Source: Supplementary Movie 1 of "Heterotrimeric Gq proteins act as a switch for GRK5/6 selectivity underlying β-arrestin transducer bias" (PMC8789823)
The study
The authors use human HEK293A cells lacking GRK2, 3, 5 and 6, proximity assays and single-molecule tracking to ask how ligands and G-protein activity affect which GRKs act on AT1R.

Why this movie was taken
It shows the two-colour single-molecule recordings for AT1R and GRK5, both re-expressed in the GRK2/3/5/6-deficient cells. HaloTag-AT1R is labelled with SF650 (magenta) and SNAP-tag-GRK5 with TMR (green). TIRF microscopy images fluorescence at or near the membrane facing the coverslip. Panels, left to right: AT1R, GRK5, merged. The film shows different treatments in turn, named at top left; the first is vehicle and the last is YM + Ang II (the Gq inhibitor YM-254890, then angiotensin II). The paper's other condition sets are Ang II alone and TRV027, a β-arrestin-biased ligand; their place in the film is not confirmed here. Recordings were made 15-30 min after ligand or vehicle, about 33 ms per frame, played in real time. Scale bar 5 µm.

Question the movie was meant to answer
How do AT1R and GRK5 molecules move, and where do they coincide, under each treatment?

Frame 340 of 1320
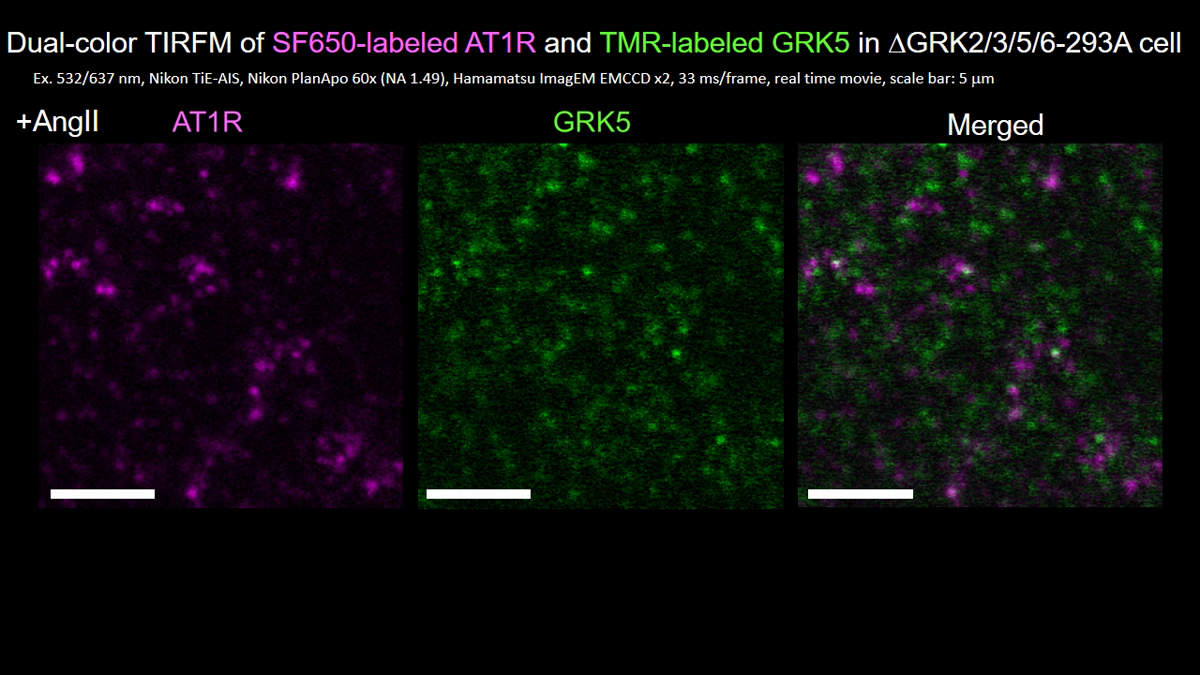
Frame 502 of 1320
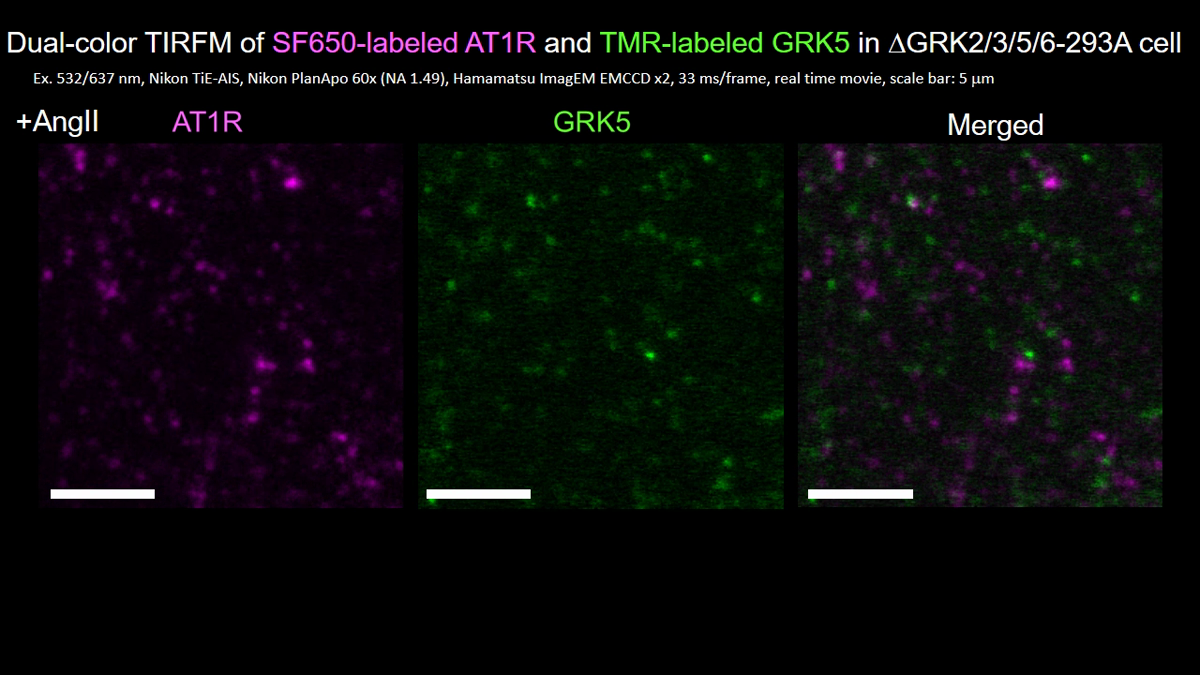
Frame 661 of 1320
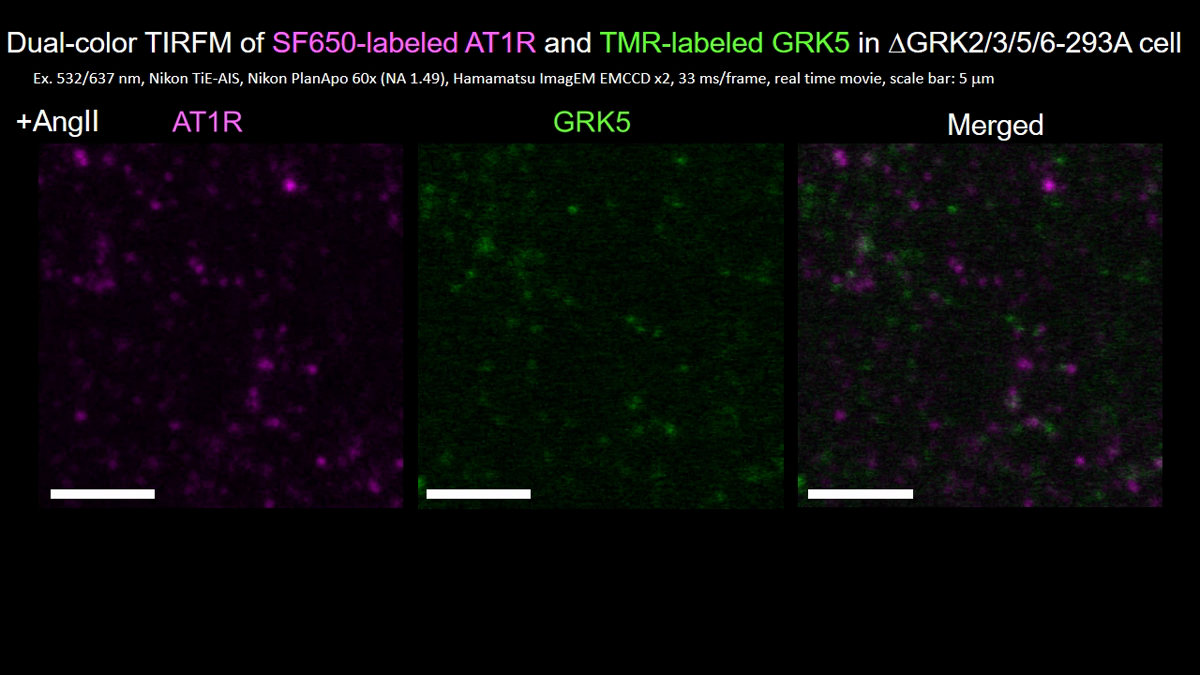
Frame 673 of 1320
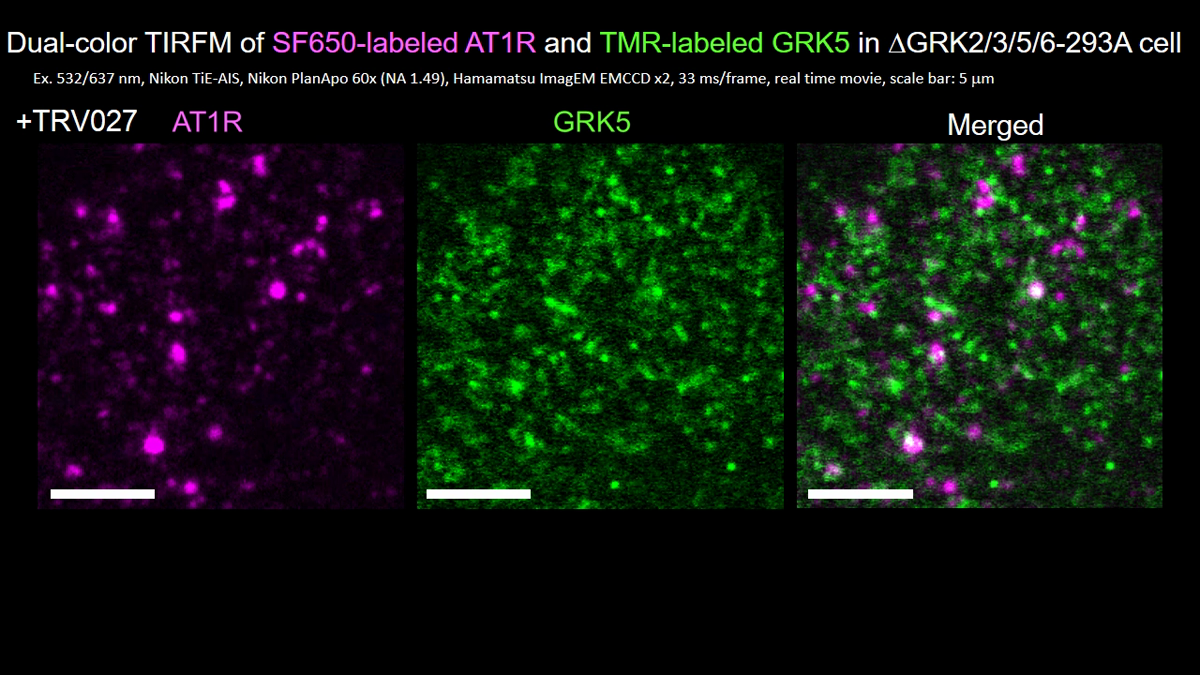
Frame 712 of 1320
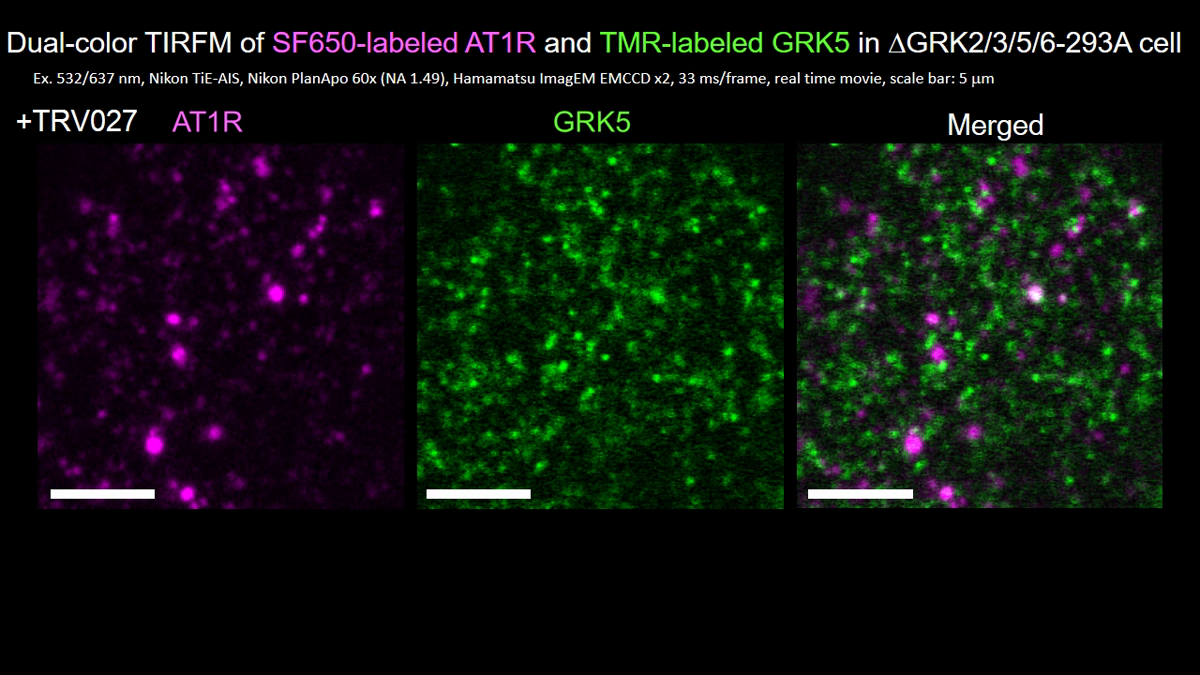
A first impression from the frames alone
GRK5 seems to favour diffuse, hazy AT1R patches over compact bright puncta. Seen: a diffuse AT1R patch in each agonist-treated cell repeatedly carries GRK5 signal. The Ang II patch shows both signals in most sampled frames from 340 to 661, the TRV027 patch does so from about 773 onward, and the YM patch from about 1060 to 1288. Nearby compact, brighter AT1R puncta mostly have little kinase. Inference: receptors in loose patches may be at an earlier stage with free tails, while compact puncta may already be arrestin-occupied or enclosed and so exclude GRK5. This could explain why GRK5 does not scale with AT1R brightness. The main alternative is membrane folds or closer contact with the glass, which would raise both signals.

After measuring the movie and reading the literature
Kinase follows broad receptor patches, drug or not
In all eight filmed cells a kinase that acts on the angiotensin receptor was somewhat enriched where receptor signal was broadly raised, but this included the two cells given no drug and the four with a different kinase, so it does not show the proposed receptor stages.

The decisive test cannot be run: there is no membrane marker, arrestin or clathrin channel. What follows is what one cell per condition allows.

The first reader saw GRK5 on hazy AT1R patches in three agonist-treated cells and little on compact bright puncta, and proposed that haze holds receptors with free tails while puncta are arrestin-occupied.

Part of this is seen. The named patches hold GRK5 in 81-100% of frames against 14-17% at typical random sites. Across the field, GRK signal follows the broad component of AT1R beyond random-shift controls in 8 of 8 cells, and the compact component adds no significant excess in 8 of 8. Hazy bright objects are GRK-rich more often than compact ones in 8 of 8 cells.

Part is not. Object by object the relation is weak: time-averaged, it is significant in 1 of 8 cells, and among 30 tracked puncta per cell the compact and hazy halves differ little (4/15 vs 4/15, 7/15 vs 10/15, 3/15 vs 6/15). Bright compact puncta are not kinase-free; they sit slightly above chance in 8 of 8 cells. GRK rises with AT1R brightness in 5 of 8. The TRV027 'hazy' group is of middling sharpness, a second dim TRV patch has no GRK5, and the strongest GRK5 spot in the YM cell sits on AT1R of ordinary width. A bright moving TRV spot is sharp but wide, so it counts only partly. Exclusion could be missed: a synthetic 20% compact signal was detected in 5 of 8 cells.

The stage model fails its specificity test. The broad coupling is present in 2 of 2 vehicle cells and in 4 of 4 GRK2 cells, so neither agonist nor GRK5 is required.

My best guess, about even odds, is that membrane amount or closeness to the glass raises both labels. Topography is known to create false clustering. Against it, the two labels barely fluctuate together, and GRK5 in the TRV group rose fourfold during the clip. True co-clustering, which the paper proposes even at baseline, is the main rival. Bleed-through and drift are unlikely.

The paper's Figs 4, 6, 7 and Supplementary Figs 10-14 plot diffusion states, oligomer sizes and colocalisation kinetics, not compactness. Literature searches found no such scoring. What is left is a small descriptive point: in these eight cells the kinases share sub-micron zones with AT1R, whatever the ligand. A membrane dye would decide what the zones are.

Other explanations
1) Real co-clustering of receptor and kinase in shared immobile domains, as the paper proposes at baseline too (about 30%). For: persistent occupancy of the named patches; the rise of GRK5 in the TRV group; the paper's immobile and slow colocalised fractions. Against: equally strong with vehicle, and 0.25-1.2 µm zones are broader than the paper's 90-250 nm confinement. Not separable from topography without a membrane marker.

2) First reader's stage model, haze = free tails, puncta = arrestin-occupied and excluding GRK5 (about 5%). For: hazy bright objects are GRK-rich more often (8 of 8). Against: same in 2 of 2 vehicle cells and with GRK2; bright compact puncta are slightly above chance, not depleted (8 of 8). Needed tests (arrestin, clathrin) cannot be run.

3) Vesicles or endosomes carrying both labels, blurred by depth (about 15%, for individual bright objects). For: the TRV spot moves about 50 px (2.5 µm) with both labels, is wide and bright. Against: does not explain the field-wide coupling.

4) Selection or display artefact: excluded for the broad coupling by random shifts; applies partly to hand-picked patches.

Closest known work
Nearest opened: PMC8789823 (source). Same: AT1R and GRK2/GRK5 share membrane domains, also at baseline. Left over: GRK coupling to broad rather than compact AT1R signal in 8 of 8 movie cells, a descriptive detail.

PMC11217499 (opened, passages): membrane topography makes proteins look clustered unless normalised to a membrane dye; CD59 clusters vanish, TfR clusters persist. Same: the mechanism I favour. Differs: SMLM, not GPCR and kinase.

PMC4227836 (not opened, search abstract): CB1R dwells in clathrin pits with β-arrestin. PMC11615292 (not opened, search abstract): two-colour single-molecule PTH1R, arrestin and clathrin. Neither abstract opening mentions GRK.

Six searches (26, 27, 28, 34, 35, 37) returned nothing scoring GRK occupancy by receptor-cluster compactness; limited to titles and abstracts.

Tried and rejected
Panel misregistration (compact null persists with 6-px slack); drift; duplicate frames; bleaching (per-frame normalisation); bleed-through; chance overlap. Shared temporal fluctuation as evidence for axial movement: weak at the patches, r=0.61 only at the YM bright spot. Exclusion of GRK5 from puncta: not shown, sensitivity limited. My own first claim that several GRK5-rich spots are 'compact' was narrowed after a check: only the YM spot has ordinary width. The claim that puncta are simply at chance was also narrowed: they are slightly above it. Ligand ranking: not attempted, one cell per condition.

